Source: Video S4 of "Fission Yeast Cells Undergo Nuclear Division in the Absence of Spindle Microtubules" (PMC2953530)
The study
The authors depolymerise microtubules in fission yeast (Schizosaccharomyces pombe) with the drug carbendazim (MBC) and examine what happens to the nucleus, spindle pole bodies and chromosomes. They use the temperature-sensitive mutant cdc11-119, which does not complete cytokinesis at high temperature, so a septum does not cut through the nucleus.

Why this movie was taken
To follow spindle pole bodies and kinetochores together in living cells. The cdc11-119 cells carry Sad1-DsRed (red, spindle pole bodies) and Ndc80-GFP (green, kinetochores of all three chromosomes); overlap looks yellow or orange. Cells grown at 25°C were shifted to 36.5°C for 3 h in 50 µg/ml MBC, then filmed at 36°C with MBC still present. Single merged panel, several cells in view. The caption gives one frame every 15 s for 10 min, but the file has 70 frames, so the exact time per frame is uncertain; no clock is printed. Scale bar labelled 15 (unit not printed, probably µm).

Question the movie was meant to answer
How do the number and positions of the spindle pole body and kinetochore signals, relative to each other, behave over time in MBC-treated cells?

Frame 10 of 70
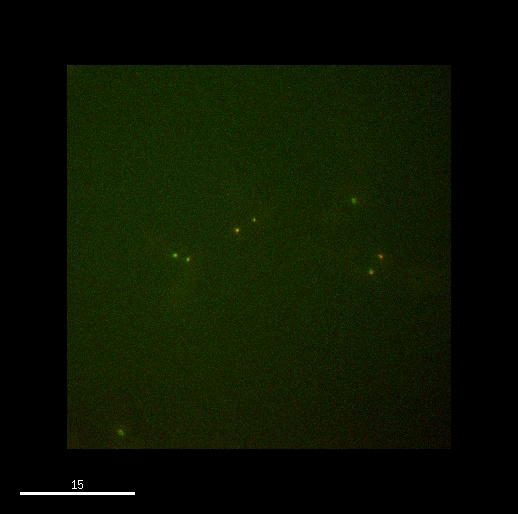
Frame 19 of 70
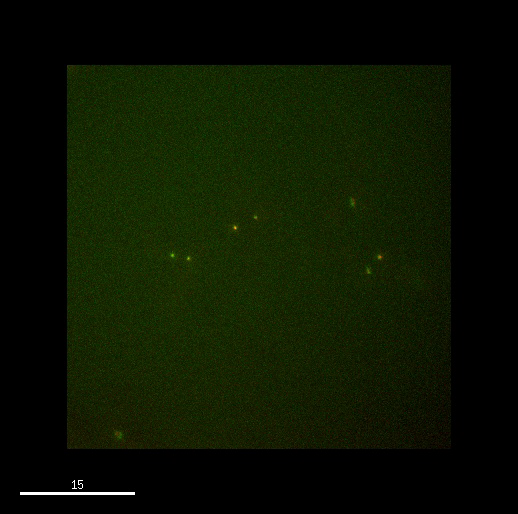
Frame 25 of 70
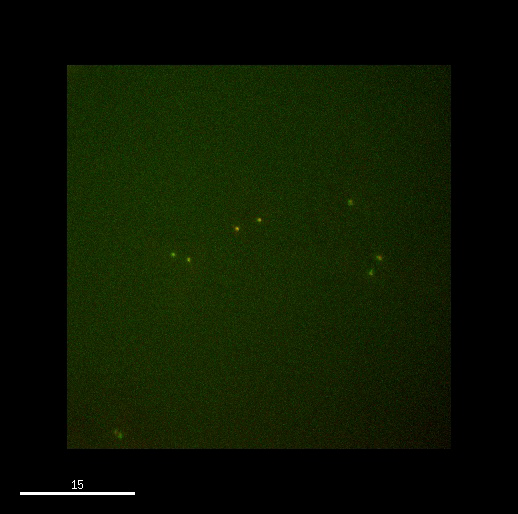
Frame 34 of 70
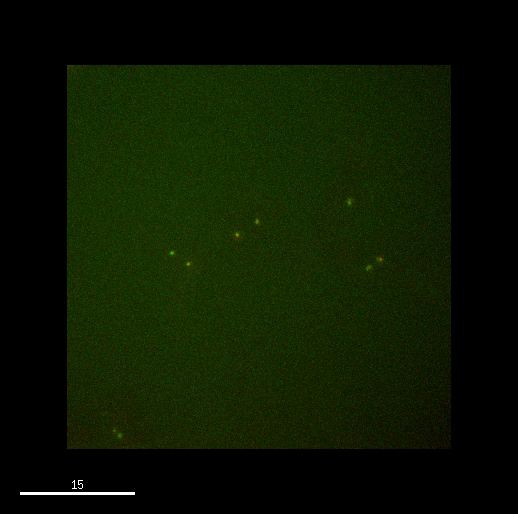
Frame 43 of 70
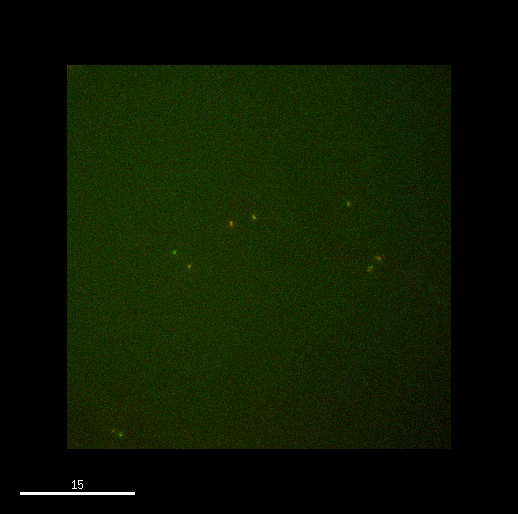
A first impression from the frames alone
One SPB-kinetochore spot becomes two, with Ndc80 lobes appearing to part ahead of Sad1. Frames show one compact spot broadening, then resolving into two foci about 1 µm apart. Both carry Ndc80 and Sad1. While they part, the Sad1 peaks lie slightly inside the Ndc80 peaks; later the two markers coincide. Established: a spindle normally pushes SPBs apart, and MBC removes it. Inference: if the order is real, the separating force may act on centromeric chromatin or the envelope, with SPBs following, rather than directly on the SPBs. Caveat: two overlapping blurred spots look closer than they are, and the longer-wavelength DsRed blurs more, which could create this offset.

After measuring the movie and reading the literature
Kinetochores spread wider than splitting spindle poles
In the one drug-treated fission yeast cell that could be followed while its spot divided without a spindle, the chromosome attachment points spread wider than the spindle poles beside them, and the poles reached the same spacing about a minute later; one cell cannot show what moves what.

Fission yeast normally pushes its duplicated spindle pole bodies (SPBs) apart with microtubules. In MBC there is no spindle, yet the SPBs still part, and the source paper proposes that centromeres stay attached and are dragged by the SPBs. The cell at the lower edge of Video S4 is the authors' own example, and Figure 5C appears to show it. It is the only cell in which I could follow a split, so every claim about order rests on 1 of 1.

In that cell Ndc80 is farther apart than Sad1 while the spot divides: 5.05 versus 3.87 px at frames 19-24, 6.92 versus 5.26 at 25-30, and 8.59 versus 8.31 by 43-48. The Sad1 curve follows the Ndc80 curve by about seven frames, roughly 70 s on the figure's clock. The gap holds with free spot widths and without any spot model, in 46 of 48 overlapping frame pairs each, and synthetic red placed at the green positions with chroma averaging and real background does not reproduce it. None of three separated pairs in the field shows the same sign at this size.

Two measurements limit this. Single spots look 2-3 px double to the fit, so which marker starts first is unknown. A residual of 0.3-0.7 px remains to frame 60, so part of the gap is probably fixed geometry, not timing.

Cause is untested. At frames 16-24 Ndc80 forms at least three foci, and Figure 5C at 200 s looks alike. The simplest account is that kinetochores loosen and spread past two neighbouring SPBs, then gather on each as the SPBs move apart. Towing of SPBs by chromatin or envelope, or a turning 3D arrangement, cannot be excluded in one 2D cell.

The paper says centromeres do not decluster, and reports 96% cen1-Sad1 association; any spreading is therefore small, about 0.1-0.2 µm. Its Table 1 also lists separated cen1 in 100% of MBC cells but two or more SPBs in only 82%. These are different strains and markers, but they fit centromeres parting without, or before, resolvable SPB separation. In what I read, the authors draw no order from this. The nearest idea elsewhere, kinetochore-derived outward force on SPBs, works through microtubules. What is new is the measured gap and lag in one cell. The deciding test is 3D two-channel fitting in many splitting cells with fluorophores exchanged.

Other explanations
1. Centromeric chromatin or the envelope tows the SPBs (first reader), about 18%. For: the lag; Table 1 (100% vs 82%); need for separase in nuclear fission. Against: order is not force; nothing here tests cause; the residual offset shows that part of the gap is not timing.
2. Changing tilt of a fixed 3D arrangement with Ndc80 deeper than Sad1, about 17%. Rotation of a collinear arrangement would keep dR/dG constant, but it rises from about 0.75 to 0.97; a non-collinear one is not excluded in 2D.
3. Blur, channel shift, chroma compression or fitting bias, about 5%. Against: two nulls, free-width and model-free measures, controls without the sign, and separate channels in Figure 5C.
4. Unequal Ndc80 load shifting the fitted centres, about 5%. The lobes are unequal, but the offset is seen on both sides before f34.

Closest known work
PMC2953530 (source, opened): nearest. Same cell and split, reported as co-movement; Table 1 holds a population hint. New here: a two-channel measurement of the gap and its 7-frame lag in that one cell.
PMC2953529 (primer, opened by passages): chromatids pulled apart by their connection to SPBs; opposite causal order.
PMC7290485 (review, section 4.4 opened; it cites Shirasugi and Sato 2019, not opened): kinetochores and cohesion give outward force on SPBs in fission yeast, but through microtubules.
PMC7618776 (opened by passages): Sad1 and Csi1 link centromeres to SPBs; cutting the link declusters them; no separation order in those passages.
Ten searches gave no report of this order without microtubules.

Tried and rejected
Channel shift: a translation cannot change separation. Magnification error: L1/L2 at 12-20 px shows none. Red blur, JPEG or chroma averaging: nulls. First tracking used wrong seeds and was discarded, redone in checks. Onset order before f13 dropped: below the fit floor. The BOT rows for f25-59 in a check are unreliable (small window lost one lobe) and not used. S5 as a test of order: Cut11 leaves the SPB. Full later coincidence of the markers, as first reported: not quite met, since 0.3-0.7 px remains.

